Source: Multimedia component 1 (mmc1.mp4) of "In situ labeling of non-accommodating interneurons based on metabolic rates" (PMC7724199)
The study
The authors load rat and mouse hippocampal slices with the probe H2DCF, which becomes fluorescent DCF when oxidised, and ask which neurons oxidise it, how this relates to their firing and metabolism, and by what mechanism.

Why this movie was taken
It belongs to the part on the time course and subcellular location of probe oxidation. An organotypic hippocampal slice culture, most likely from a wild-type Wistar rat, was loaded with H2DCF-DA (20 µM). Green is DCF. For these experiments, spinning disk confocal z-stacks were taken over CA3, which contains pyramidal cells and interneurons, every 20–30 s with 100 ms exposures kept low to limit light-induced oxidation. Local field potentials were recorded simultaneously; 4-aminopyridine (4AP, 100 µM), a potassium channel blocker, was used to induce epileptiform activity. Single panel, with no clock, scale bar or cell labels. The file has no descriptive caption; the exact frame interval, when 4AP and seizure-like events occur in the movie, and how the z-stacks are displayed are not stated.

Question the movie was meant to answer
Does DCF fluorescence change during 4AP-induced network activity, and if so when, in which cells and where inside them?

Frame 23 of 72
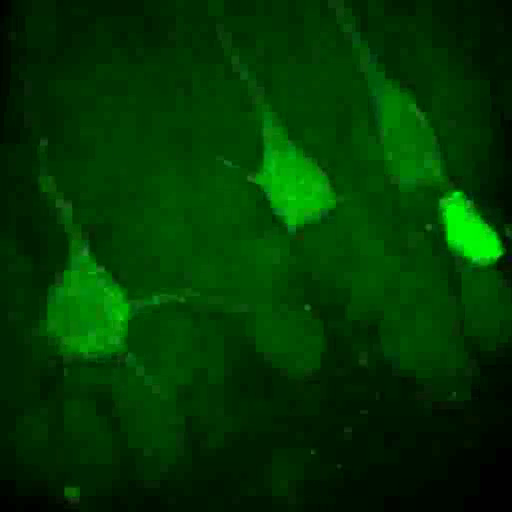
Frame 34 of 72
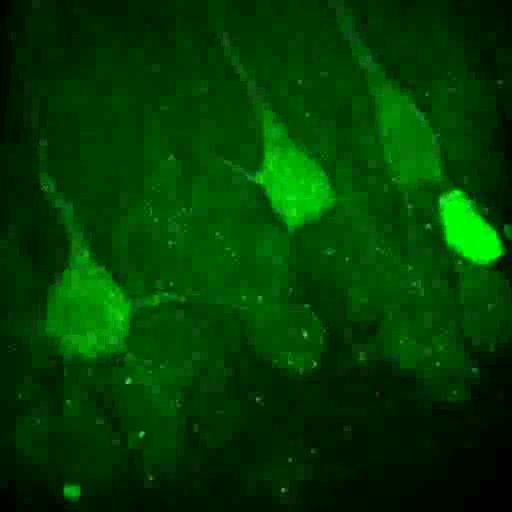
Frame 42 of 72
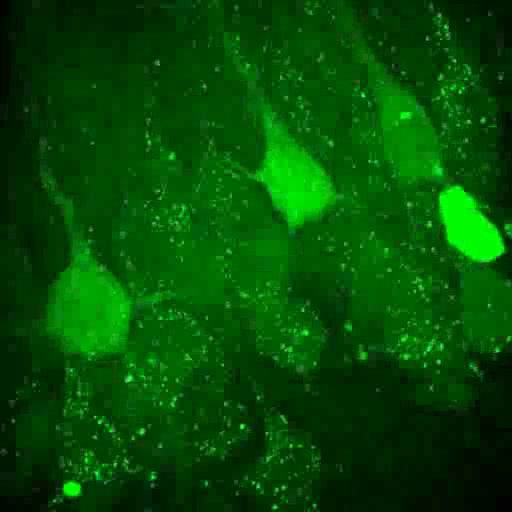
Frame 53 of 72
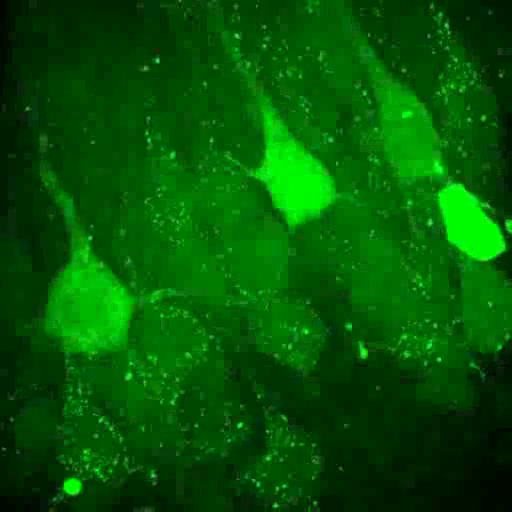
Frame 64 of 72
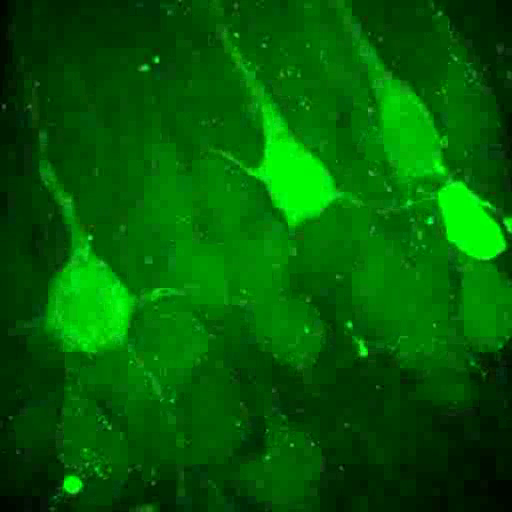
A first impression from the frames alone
Puncta are recruited in stages, ending in a field-wide burst as the slow DCF rise resumes. Seen: a few puncta appear near frame 30, many by frame 34, and far more at frames 38-39. At that step the dim somata gain outlines and the tissue shifts slightly; by frames 42-45 the diffuse DCF rise has resumed. Known: synchronous 4AP discharge loads mitochondria with calcium and can swell tissue. Inference: an organelle phase of oxidation may precede or accompany the faster cytosolic phase. The staged build-up over at least three images fits poorly with a single focus jump. A progressive focus drift, or compression withholding faint spots, remains a strong rival.

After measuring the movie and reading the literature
Seizure lights up dots inside brain cells
In one filmed field of a hippocampal slice, hundreds of tiny spots of an oxidation dye light up over about three successive images, during what the source paper's own recording identifies as a drug-induced seizure, then fade while the cells keep brightening; the paper already reports and plots this.

Four tests that would settle the cause cannot be run here: raw image stacks to exclude a depth change, a mitochondrial marker, seizure imaging with firing blocked, and a second movie. What follows rests on one burst in one field.

The first reader saw something real. Weakly loaded CA3 cells are nearly smooth until about frame 30; a few bright dots then appear, more at frame 34 and hundreds at frame 38. The 72 frames are only 20 real images, so the burst spans four. Spot counts run 91, 109, 169, 542, 586, 601 and fall to 194 by the end. The staging holds up: 30 of 35 spots new at frame 30 and 55 of 80 new at frame 34 are found again at the next image, against 1.5 and 6.2 by chance. All four weak somata counted gain spots; none of three bright somata does at the main step, perhaps because their cytosol hides them.

Artefacts weaken the jump without removing the event. The tissue moves about 1.7 px at frame 38, the largest step in the movie, and my two focus measures were inconclusive. Compression is heavy and probably exaggerates the step. But spots rise before it and later fade while the cells beneath stay outlined, and the paper's cleaner stills show the same order.

The paper supplies the clock. Changes in my spot count match its plotted fine-structure trace at zero lag (r = 0.95; 0.77 without the largest step; 0.49 for plain brightness). That is probably the same recording, so it dates the movie rather than replicating it. Frame 30 then falls at seizure onset and frame 38 in intense discharge. The reader's idea of an organelle phase at or just before a faster cytosolic phase fits, with two limits: diffuse fluorescence never stops rising, so "resumes" is too strong, and it is already faster at frame 38, so any lead is about one image. That the dots are mitochondria, and how dye is oxidised, is untested; another seizure model found no mitochondrial superoxide signal.

None of this is new. The paper states that small subcellular spots appear right after seizure onset, then a homogeneous cytosolic increase, cites this movie, and plots both with the field potential. A second field shows dotted pyramidal cells, and another trace shows two rises with two seizures. What remains is a finer count of a published result, plus an unexplained small tissue shift.

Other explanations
1. Focus or z shift brings a spot-rich plane into view (about 10% as the main cause; not excluded). For: largest shift at frame 38; lower somata gain outlines; 25 of 80 spots new at frame 34 are not found at 38. By eye a thin process below the left soma is hidden from about frames 40 to 62, but my contrast measure along it did not fall at that time (9.1 at frame 36, 14.4 at 40) and is confounded by spots. Edge sharpness was inconsistent: it dropped at the mid-soma edge (0.185 to 0.121), rose at the right soma (0.088 to 0.174), and was unchanged at the left (0.064 to 0.062). Against: spots rise before the jump; 55 of 80 persist across it against 6.2 by chance; spots later fade while soma C keeps its outline (65/43 at frame 42, 91/69 at 70) and drift does not reverse. The z-stacks have 10-15 planes at 1-1.2 µm, which would buffer a small shift if projected; the display is unstated. Fig. 3Ca shows the effect in another field.
2. Compression withheld faint spots (about 5% as the main cause; it probably sharpens the jump). Identical neighbouring pixels fall from 69-86% before frame 38 to 48-55% after. Against: the cleaner stills in Fig. 3Ab show the same order.
3. Light-driven oxidation: explains the steady baseline, as the authors say, but not a transient burst.
4. Organelles other than mitochondria, e.g. lysosomes (about 25%): no test available.
5. Spreading depolarisation or swelling: the plotted field potential shows a slow negative shift at onset; could explain tissue movement; undecidable.

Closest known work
Nearest: PMC7724199, the source paper (opened): same recording, same sequence, same mitochondrial reading. Left as new: only an image-by-image spot count and position check.
PMC4649505 (opened, passages): low-magnesium seizure-like activity in glioneuronal cultures raises ROS but shows no MitoSOX increase, and hydroethidine may dequench when released from mitochondria. Different probe and preparation; it speaks against assuming mitochondrial ROS.
PMC11519816 (opened, passages): spreading depolarisation oxidises cytosolic roGFP in CA1 with marked swelling; tissue scale, no organelle spots.
PMC9329753 (opened, passages): electron-transport inhibitors convert DCFH2-DA to DCF without cells; a caution on probe specificity.
PMC4802380 (not opened, search abstract): spontaneous redox signals in single axonal mitochondria; not seizure-driven.

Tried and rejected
Single focus jump as the whole cause: rejected as less likely, not excluded. Repeated or spliced frames: each image held 3-4 frames, no jump back seen. Soma area as a swelling test: unusable, thresholds follow brightness and saturation. Edge width as a focus test: inconsistent across three edges. Contrast of the thin process: did not confirm its loss, confounded by spots. Early spots as a separate class: amplitude at frame 38 is 22.4 for spots matched to frame 34 and 23.6 for new ones, so no. Match to the published trace after dropping the main step: weaker, 0.77. Counting spots in the printed stills: the figure file was not in the sandbox.

